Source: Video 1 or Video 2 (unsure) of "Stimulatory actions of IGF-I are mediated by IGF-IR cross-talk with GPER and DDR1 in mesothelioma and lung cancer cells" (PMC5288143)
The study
The authors treat cultured IST-MES1 human malignant mesothelioma cells and A549 lung cancer cells with the growth factor IGF-I or with collagen I (COL1), and test the parts played by three receptors: IGF-IR, GPER and the collagen receptor DDR1.

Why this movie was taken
It belongs to a time-lapse set on chemotactic motility of IST-MES1 cells. Videos 1-6 concern IGF-I, COL1 and a DDR1 inhibitor; Videos 7-12 concern silencing of IGF-IR or GPER. Which treatment is shown here is unsure; it may be an untreated (vehicle) control or a treated sample. Single panel, greyscale transmitted light, no fluorescent marker mentioned. Cells were seeded in 6-well plates and kept at 37 °C, 5% CO2. Images were taken every 10 min for 8 h; no clock is printed. The scale bar reads 100 µm in the first frame and 200 µm, drawn about twice as long, in the last.

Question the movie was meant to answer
How much do the cells move over 8 h in this condition, for comparison with the other conditions?

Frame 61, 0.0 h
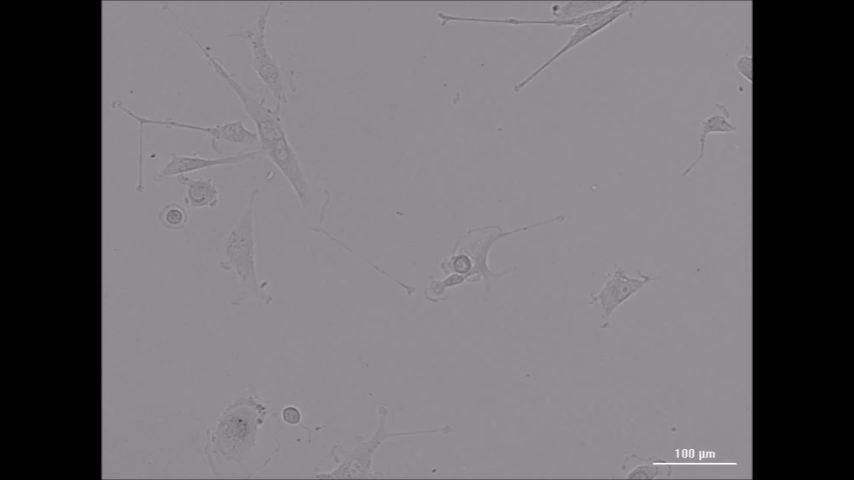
These are IST-MES1 mesothelioma cells, spread thinly enough on the plate that most can crawl without being blocked by neighbours. In crawling cells generally, actin polymerisation pushes out a flat lamella, integrin adhesions grip the substrate, and myosin contraction pulls the body forward and frees the rear. IGF-IR, GPER and the collagen receptor DDR1 can feed into this machinery through kinase signalling. The opening title reads vehicle + DDR1 IN, so no IGF-I or COL1 was added and DDR1 is meant to be blocked, probably by DDR1-IN-1, a selective inhibitor that binds the inactive form of its kinase (PMC4058747). This is the baseline for the inhibitor; it cannot by itself show what DDR1 contributes.

The population starts out mixed in shape. Several cells are stretched into spindles with processes about 100 µm long, some ending in small, splayed feet that are probably adhesion sites. A single frame cannot tell whether these are advancing protrusions or tails that have failed to let go. Other cells are more broadly spread: the one near the lower left has a thin skirt around a granular centre, with no single dominant front. A few are compact and round, so weakly attached; they could be entering mitosis, still settling or dying. The lower round cell keeps a thin, branched thread to the substrate, probably a retraction fibre left as it rounded up.

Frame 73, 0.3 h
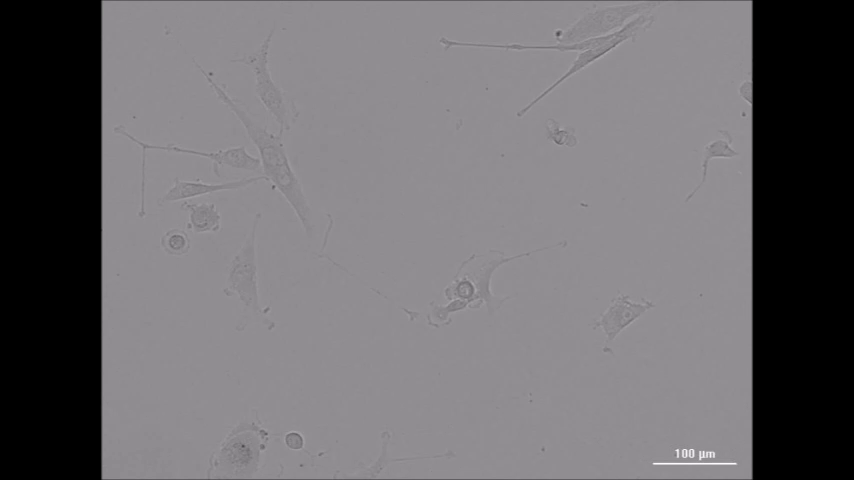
The cells are reworking their edges while their bodies stay almost in place. The whole field has shifted by about 30 µm, taking cells, threads and attached debris with it, so this is the stage and not migration. Relative to one another, the cells keep nearly the same spacing.

The small cell beside the central spread cell shows a more ruffled rim, which suggests local actin-driven protrusion, and the compact cell at upper left has knobbly projections around its edge with no dominant front. The longest spindle's thin upper tail still runs past a dark attached speck to a small splayed foot roughly 75 µm beyond it, as it did at the start, so this tail is anchored and has not let go. The other long processes and their splayed feet persist, which supports the idea that they are anchored, though not which end leads.

A crumpled body has appeared below the upper spindles, where nothing was before. It is probably a loose cell or debris drifting in from the medium, so it should not be counted as a migrating cell.

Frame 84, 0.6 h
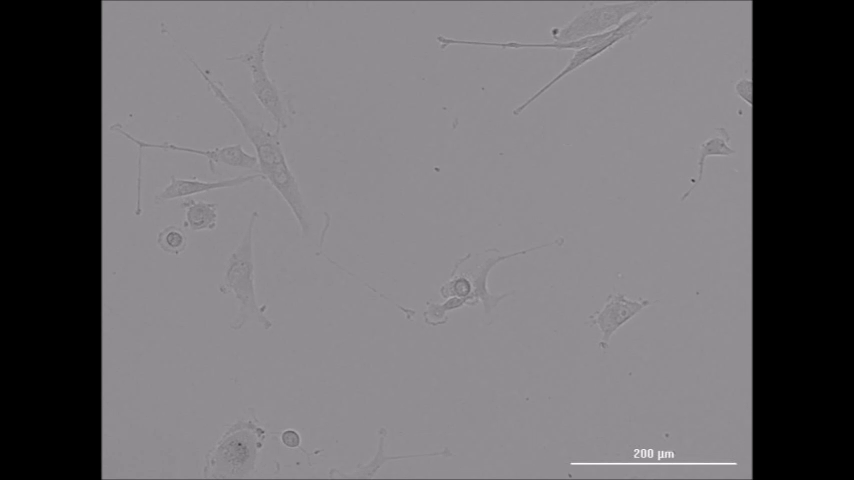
The cells stay anchored and remodel their margins rather than travelling. After allowing for a small shift shared by the whole field, their bodies and the long processes' feet keep nearly the same relative positions. Tension in these processes is probably balanced by adhesion at both ends, so contraction does not yet pull the body forward. About 20 minutes is short, though, and slow crawling of a few micrometres could be missed.

The clearest edge change is in the small cell beside the central spread cell: its ragged outer skirt now looks fuller and more rounded, consistent with local actin-driven spreading. The cell at the far right keeps its curved protrusion and opposing thin tail, so it has polarity without clear displacement. Both round cells remain undivided, leaving mitosis, poor attachment and death all possible.

The crumpled body has vanished, so it was drifting through rather than settling, as I suggested earlier.

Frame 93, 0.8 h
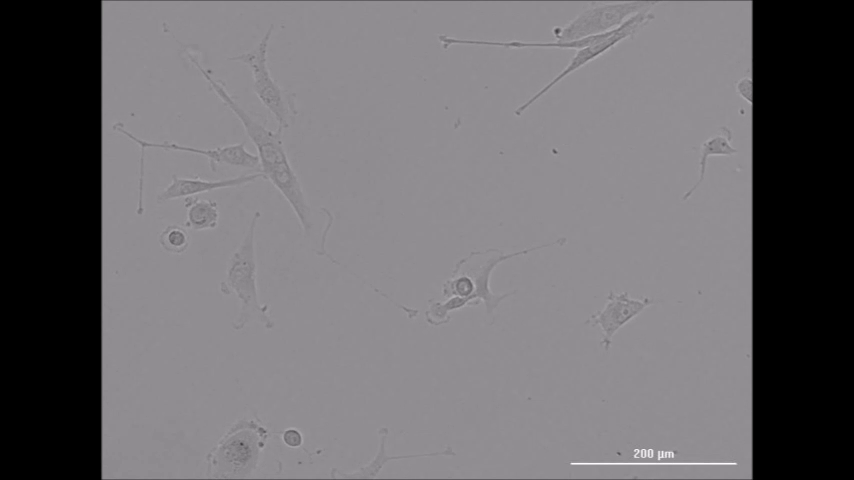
The cells are still extending and withdrawing their edges without carrying their bodies forward. Apart from a small shift shared by the whole field, nuclei, long processes and splayed feet keep their relative positions.

A pale, blurred veil crosses the longest spindle's upper tail partway along, not at its foot. It lies out of focus and the tail's line continues on both sides, so it is more likely a body drifting overhead than a new lamella. The tail's far foot is unmoved. Two nuclei lie one behind the other along this spindle's axis, so it is either binucleate or two closely overlapped cells.

The isolated angular cell at lower right has a spikier rim and lower foot, consistent with small protrusions testing the substrate in several directions. The compact cell at upper left rearranges the knobs on its margin, perhaps blebs, without spreading. Its round neighbour keeps a thin skirt, so it is at least partly attached. No cell has divided.

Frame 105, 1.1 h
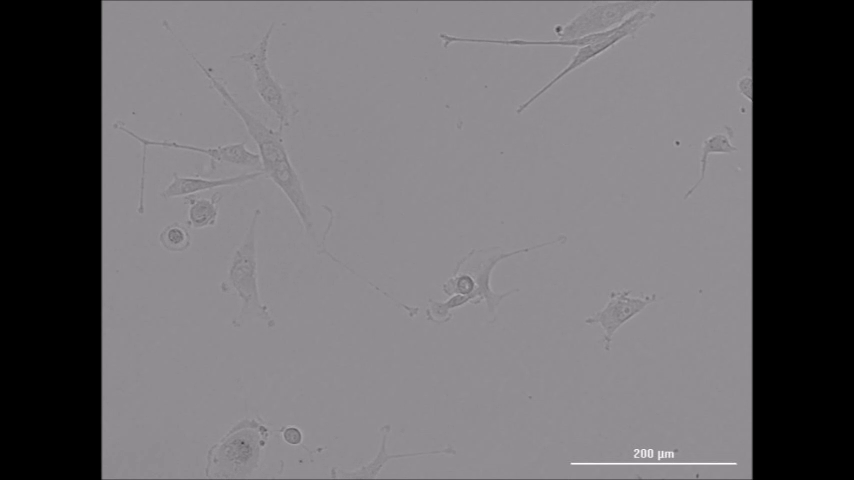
The cells are still probing at their edges while their long processes hold, with no clear translocation of any body over this interval. The veil over the longest spindle's upper tail was gone within 10 minutes, leaving the same thin tail with its far foot in place. That fits material passing overhead, and the tail still seems anchored.

The compact cell at upper left has put out a larger rounded lobe on the side facing the nearby spindle. This is probably a bleb, in which pressure from cortical contraction lifts membrane off the cortex, though a ruffle would look similar. The isolated angular cell now has clearer pointed corners on opposite sides, suggesting that competing protrusions are anchoring and pulling against each other. That could explain activity without travel, but traction is not visible here. The round cells remain undivided.

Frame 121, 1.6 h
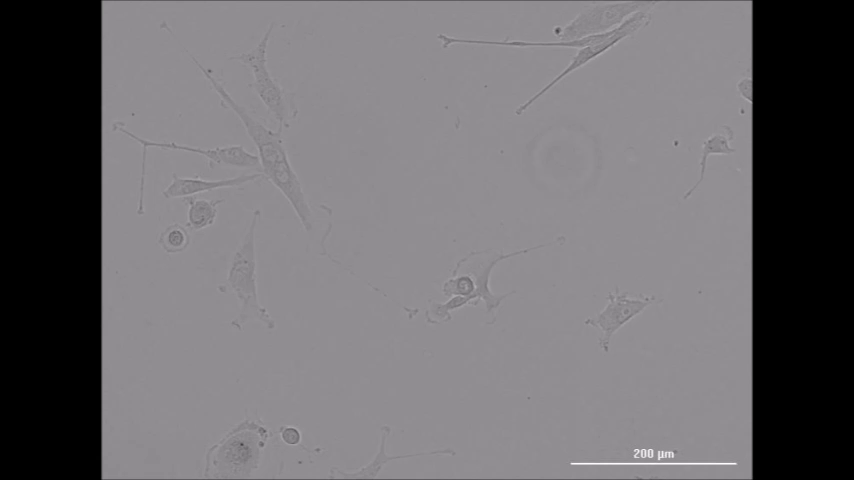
The attached cells remain held in place while their margins keep remodelling; half an hour brings no clear net movement of any body. The isolated angular cell is the most active: its upper edge now carries a row of finer spikes and its lower foot has drawn into a denser, knobbly tip. This suggests actin-rich protrusions forming on one side while another folds back or contracts, with no side yet winning. The compact cell at upper left first narrowed the lobe facing the spindle to a thin loop, still there 10 minutes later, and now shows finer projections instead. Blebs usually rise and fall within a few minutes, so a slowly folding ruffle is at least as likely.

The longest spindle's tail and trailing thread look fainter, but so do other thin processes, and their far tips stay put, so I would not read this as release. A lumpy, rounded cell appeared below the central group and was gone in the next image, so it was probably floating. The round cells have not divided.

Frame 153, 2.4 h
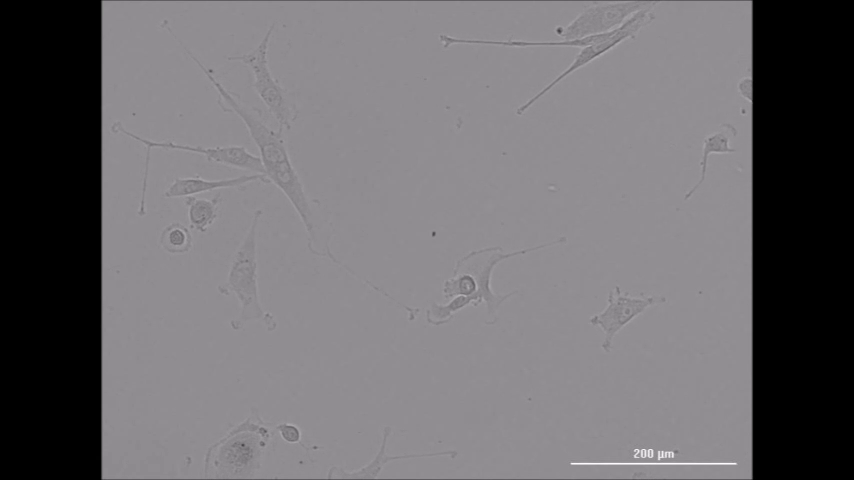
The cells are still held by their far anchors, but protrusion has built up at particular sites. The longest spindle's lower end has lengthened by roughly 10 µm and spread a small, very thin foot that reaches its trailing thread. The loose curled edge that stood beside this tip has faded but still meets the thread, so it is probably the far margin of the same thin lamella. Small curled edges also flank its upper shoulder. Its upper tail is distinct again with the tip unmoved, confirming that the earlier fading was optical. Both ends hold, so the cell stretches without clear travel of its nuclei.

The isolated angular cell has gathered its upper row of spikes into one main peg and lengthened its right corner slightly, perhaps because fewer adhesions are maturing while others are lost.

The lower round cell has become teardrop-shaped, pointing toward the spread cell beside it. That shape, and the lack of division in either round cell over 2.4 h, makes normal mitosis less likely; poor attachment or early respreading remains possible.

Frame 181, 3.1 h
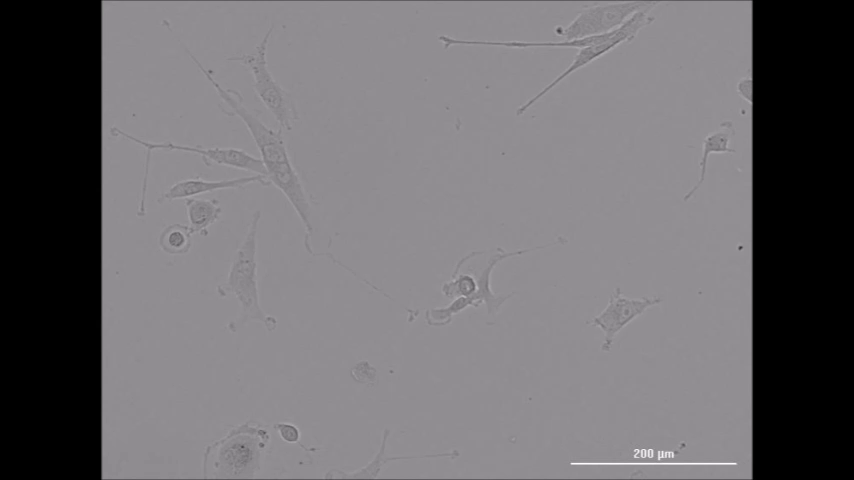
The cells remain tethered with no clear translocation of any body, while protrusion is shared between separate sites. The longest spindle's lower foot persists and has opened into a rounded fan, and larger curled lamellae now lie along its upper shoulder. Actin is probably driving spreading at both places, so the cell lacks a single committed front, and its nuclei stay put.

The compact cell has extended a knob to the skirt of its round neighbour, and the contact has lasted about 20 minutes. That persistence favours an adhesive protrusion over a short-lived bleb, though overlap alone could look the same. The isolated angular cell's right corner has slipped back about 5 µm, so the bias I suggested there has not held.

A lumpy cell or clump is newly present in the open area. It was absent 10 minutes earlier, so it came from the medium and did not crawl there; one image cannot show whether it has settled.

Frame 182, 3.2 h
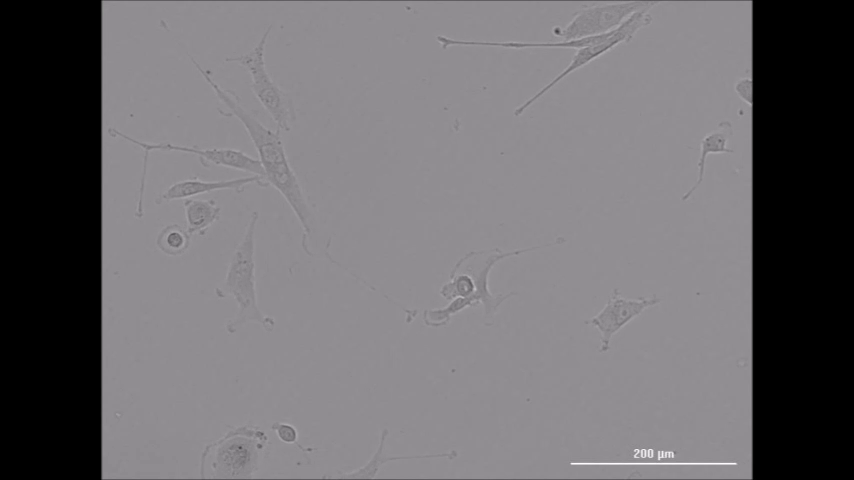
The cells remain tethered, and the 10 minutes bring only small, local protrusions. Allowing for a slight shift shared by the whole field, the nuclei, long processes and splayed feet hold their relative positions. The longest spindle keeps its lower fan, whose front has rounded into a smooth cup about 30 µm wide without reaching clearly further. This fits a thin lamella held out by actin and adhesion, with no pull yet on the body.

The spindle just above the compact cell has raised a small lip under its process, probably a local ruffle. The compact cell's knob has become a tapered corner still touching its round neighbour, which strengthens the case for an adhesive protrusion over a bleb, though overlap remains possible. The round cell is undivided.

The lumpy cell or clump has gone from the open area, so it was drifting through and had not attached.

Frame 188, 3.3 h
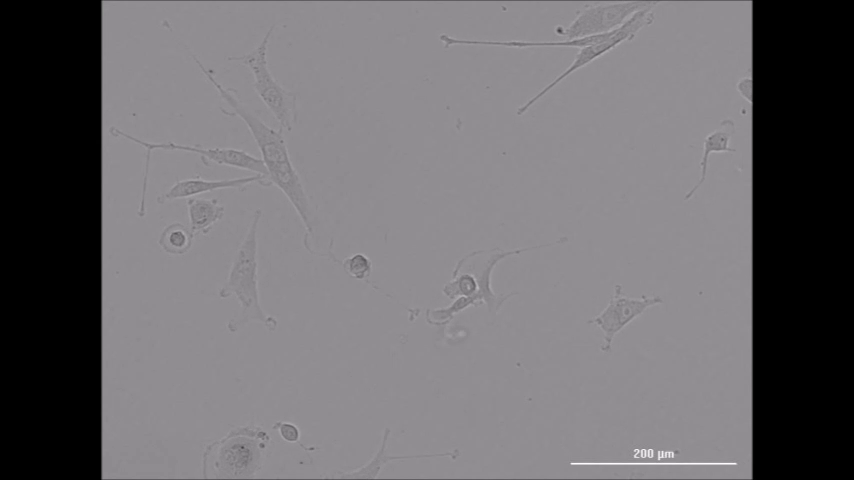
The attached cells stay tethered over these 10 minutes. Once the few micrometres of shift shared by the whole field are allowed for, nuclei and anchored feet keep their relative positions. The longest spindle holds its cup-shaped lower fan without advancing it, so adhesion probably balances protrusion there and contraction has not moved the body.

A lumpy, rounded cell or clump, about 25-30 µm across, now sits on the thread just beyond this fan. It was absent 10 minutes earlier and no attached cell has rounded up to account for it, so it almost certainly came from the medium. It may be the loose body seen before. It is in focus, at or near the substrate, but whether it has stuck is unknown. The thread appears undeflected.

The compact cell keeps its tapered corner against the round neighbour, further favouring adhesion. The isolated angular cell's upper peg looks slightly taller, consistent with local actin-driven extension.

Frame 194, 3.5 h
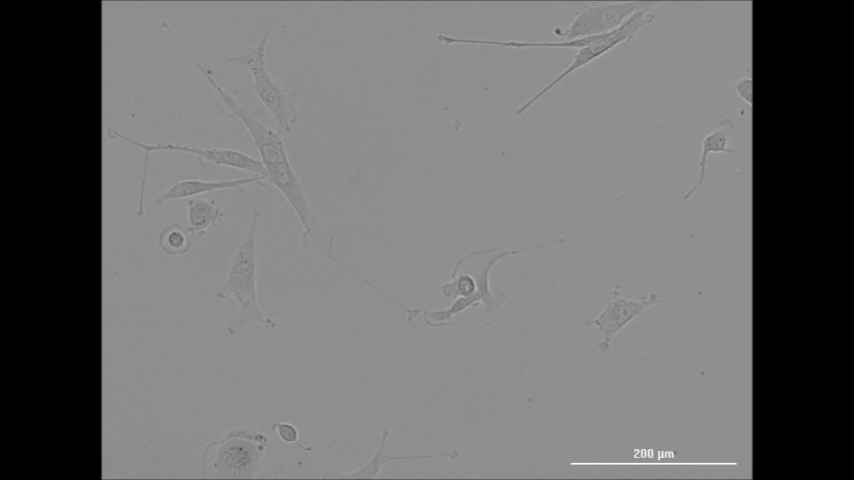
The longest spindle is drawing in its lower lamella while its body stays tethered. The near side of the fan has shortened to a narrow flap at the process tip and its smooth front has mostly faded, as expected if adhesions under a thin actin sheet failed to mature; a drop in edge contrast could exaggerate the loss. The fan's far margin is still there, rising from the trailing thread where a curled edge has stood since the start, so that side is probably better anchored. On the upper shoulder, a fuller scalloped veil now spreads from one flank, so protrusion is again shifting between sites without moving the nuclei.

The lumpy body has left the thread, so it had not stuck firmly. The thread is intact and undeflected, which supports its being anchored at both ends.

The isolated angular cell's lower foot has rounded into a knob, probably a local retraction or fold. The compact cell's tapered corner has broken into small knobs, making its contact with the round neighbour less certain.

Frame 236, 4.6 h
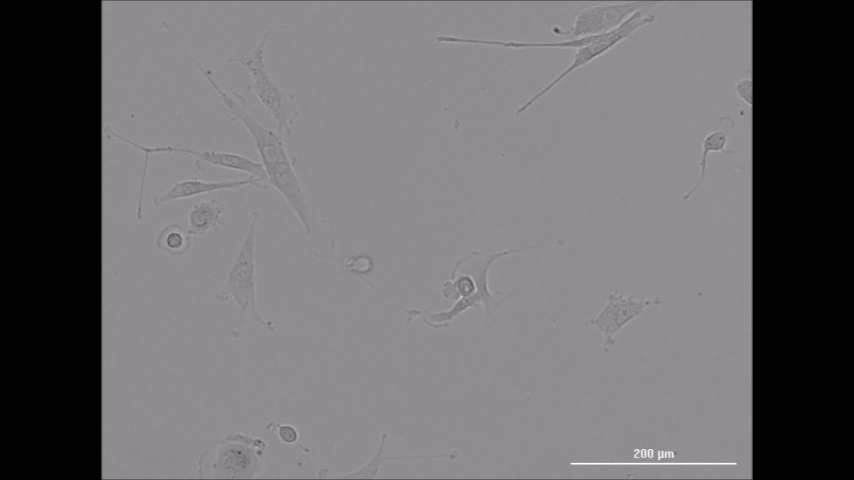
Most attached cells remain tethered for another 70 minutes, but two are sliding slowly between their anchors. The dense body of the elongated cell in the central group has edged roughly 5 µm toward the spread cell while its flat outer end stays put. The nucleus of the branched cell touching the longest spindle has also crept, by about 12 µm since the start, as its body thinned. Contraction between fixed adhesions could do this without any free front.

The longest spindle lost most of its lower fan within about 20-30 minutes, but by now a thin curved front has re-formed below the tip and meets the thread, so protrusion there is rebuilt rather than abandoned. At the other end, the thick shoulder has drawn back about 10 µm along the upper tail, leaving a thinner shaft. Both nuclei stay in place.

The isolated angular cell's upper peg has shortened into several small spikes and its knobbed lower foot has narrowed, so protrusion is again being redistributed rather than committed. A blurred, rounded body has appeared on the spindle's thread within 10 minutes, like the earlier floaters; whether it has attached is unknown. Both round cells remain undivided.

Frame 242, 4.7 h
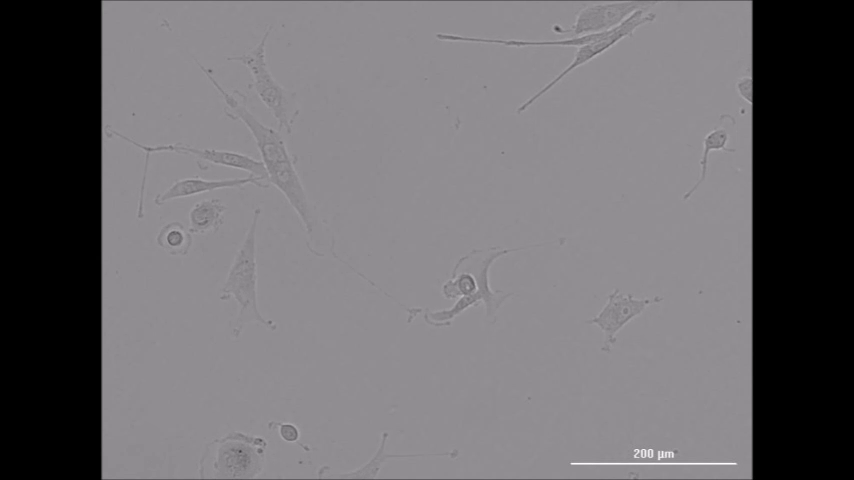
The attached cells remain tethered, and clearing of the loose body from the longest spindle's thread within minutes shows that it never stuck firmly. The thread is unbroken and nearly straight, consistent with anchorage at both ends. It can now be followed to the splayed foot beside the elongated cell of the central group, so it may be a retraction fibre left by a passing cell or a membrane bridge between two cells; transmitted light cannot show which. One of its beads has slid about 10 µm toward the spindle since the start while the bead nearest the foot has not moved, so material is probably being drawn slowly along the thread toward the cell.

Two faint curved limbs flank the spindle's lower tip and meet the thread, clearer than 10 minutes ago. They probably edge a very thin lamella that is being held open, but the tip and nuclei have not advanced.

The compact cell has replaced a smooth loop on its outer side with a fringe of fine projections, probably by local actin remodelling. Neither round cell has divided.

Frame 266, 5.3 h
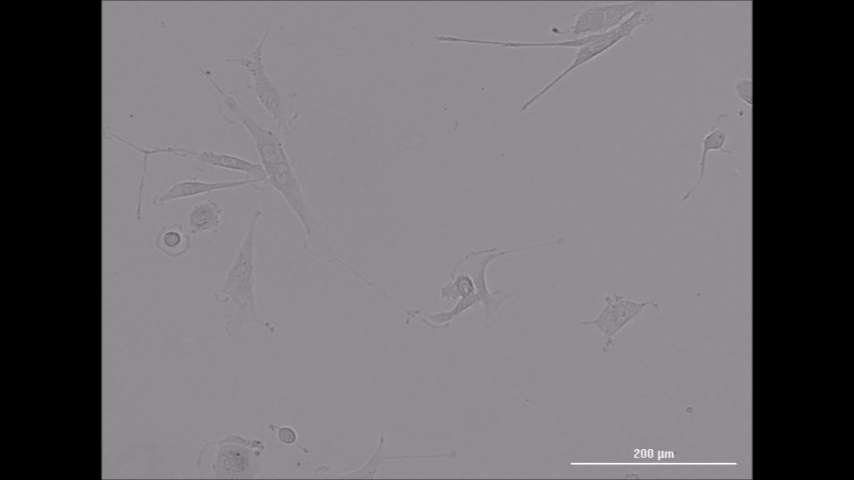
Most attached cells are still tethered: over the latest half hour or so few bodies clearly move, once the few micrometres shared by the whole field are allowed for. The elongated cell of the central group is the slow exception, its dense body edging a few micrometres further toward the spread cell while its flat outer end holds.

Protrusive activity is now mostly in thin lamellae. At the longest spindle's lower tip, the two curved limbs persist and seem joined below the tip, with the thread leaving from their edge. That favours a very thin lamella over leftover remnants of the earlier fan. A smooth lobe also bows out from its upper shoulder, so opposite ends still compete.

The triangular spread cell below the round pair has opened a curled lobe at one basal foot, visible within 10 minutes and still present, which suggests actin-driven spreading there. Its pointed upper end has not moved.

The thread has faded near the central group, but overall contrast fell too, so I cannot call this a break. The round cells remain undivided.

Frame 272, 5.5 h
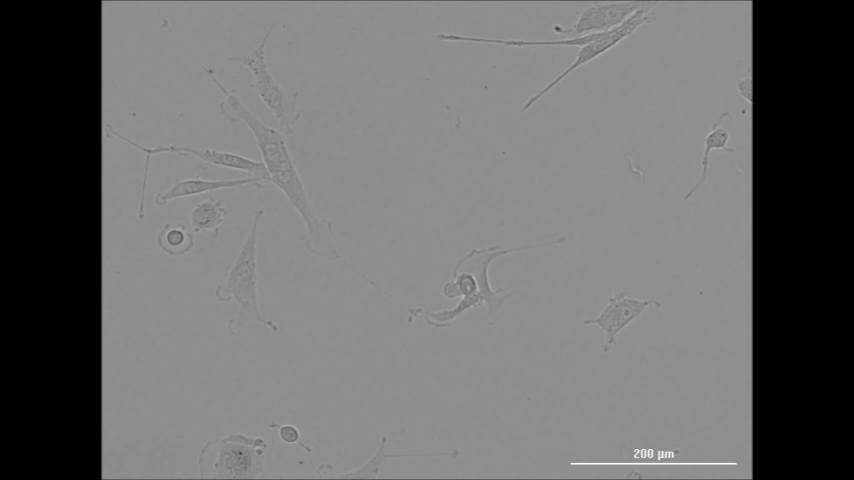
The attached cells remain tethered over these 10 minutes. Once a shift of a few micrometres shared by the whole field is allowed for, nuclei, long processes and splayed feet keep their relative positions.

The clearest change is in the small cell beside the central spread cell: its ragged skirt has drawn into a smaller, smooth-edged lobe. Probably its actin-rich ruffles folded back or contracted, though a bleb could look similar. The isolated angular cell has turned the spikes on its upper edge into a blunter lobe, and its lower foot is less knobbed, while its corners hold. It is still redistributing protrusion rather than choosing a front.

The longest spindle keeps both its lower veil and the smooth lobe on its upper shoulder, and the triangular cell keeps its basal lobe. This persistence suggests that these thin lamellae have some adhesion, but it has not yet produced travel. The round cells remain undivided.

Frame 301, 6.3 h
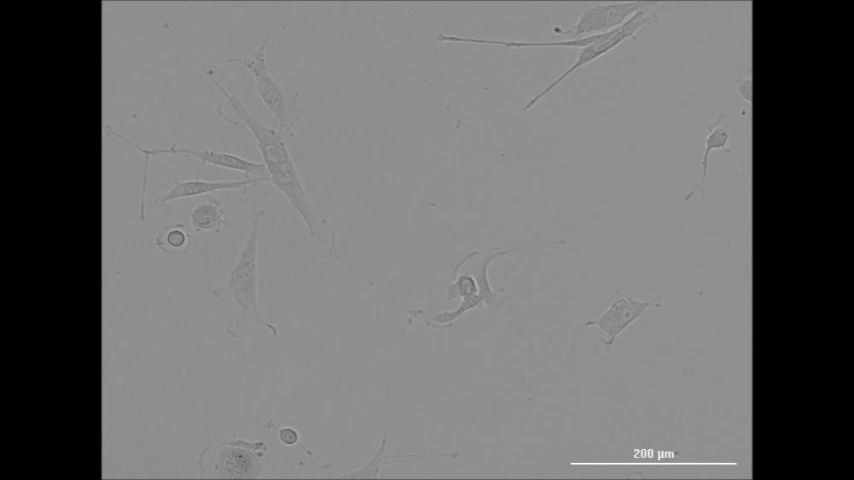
Most attached cells stay tethered for another 50 minutes or so, with protrusion again shifting between sites. The exception is the elongated cell of the central group: its dense body has now moved about 15 µm since 3.5 h, up against the base of the spread cell, leaving a narrow neck and a flat outer end behind. Contraction toward the inner attachment probably hauls the body along, so one cell does translocate, slowly.

At the longest spindle's lower tip, the looped veil first broadened, then its edges straightened into angular limbs meeting the thread. This suggests a thin, actin-driven sheet anchored at its corners and drawn taut between them. The thread can again be followed to the foot beside the elongated central cell, so its earlier fading was optical rather than a break.

Elsewhere, thin edges are folding back. The triangular cell's curled side lobe has shrunk to a ragged peg, and the small central cell's smooth lobe is smaller and rougher, probably because young adhesions failed and contraction drew them in. The isolated angular cell's lower foot has shortened as its lower margin filled out, while its corners hold.

The undivided lower-left round cell, beside the compact cell, has turned part of its smooth skirt into persistent small knobs. It is still attached and remodelling its edge, but is not clearly respreading.

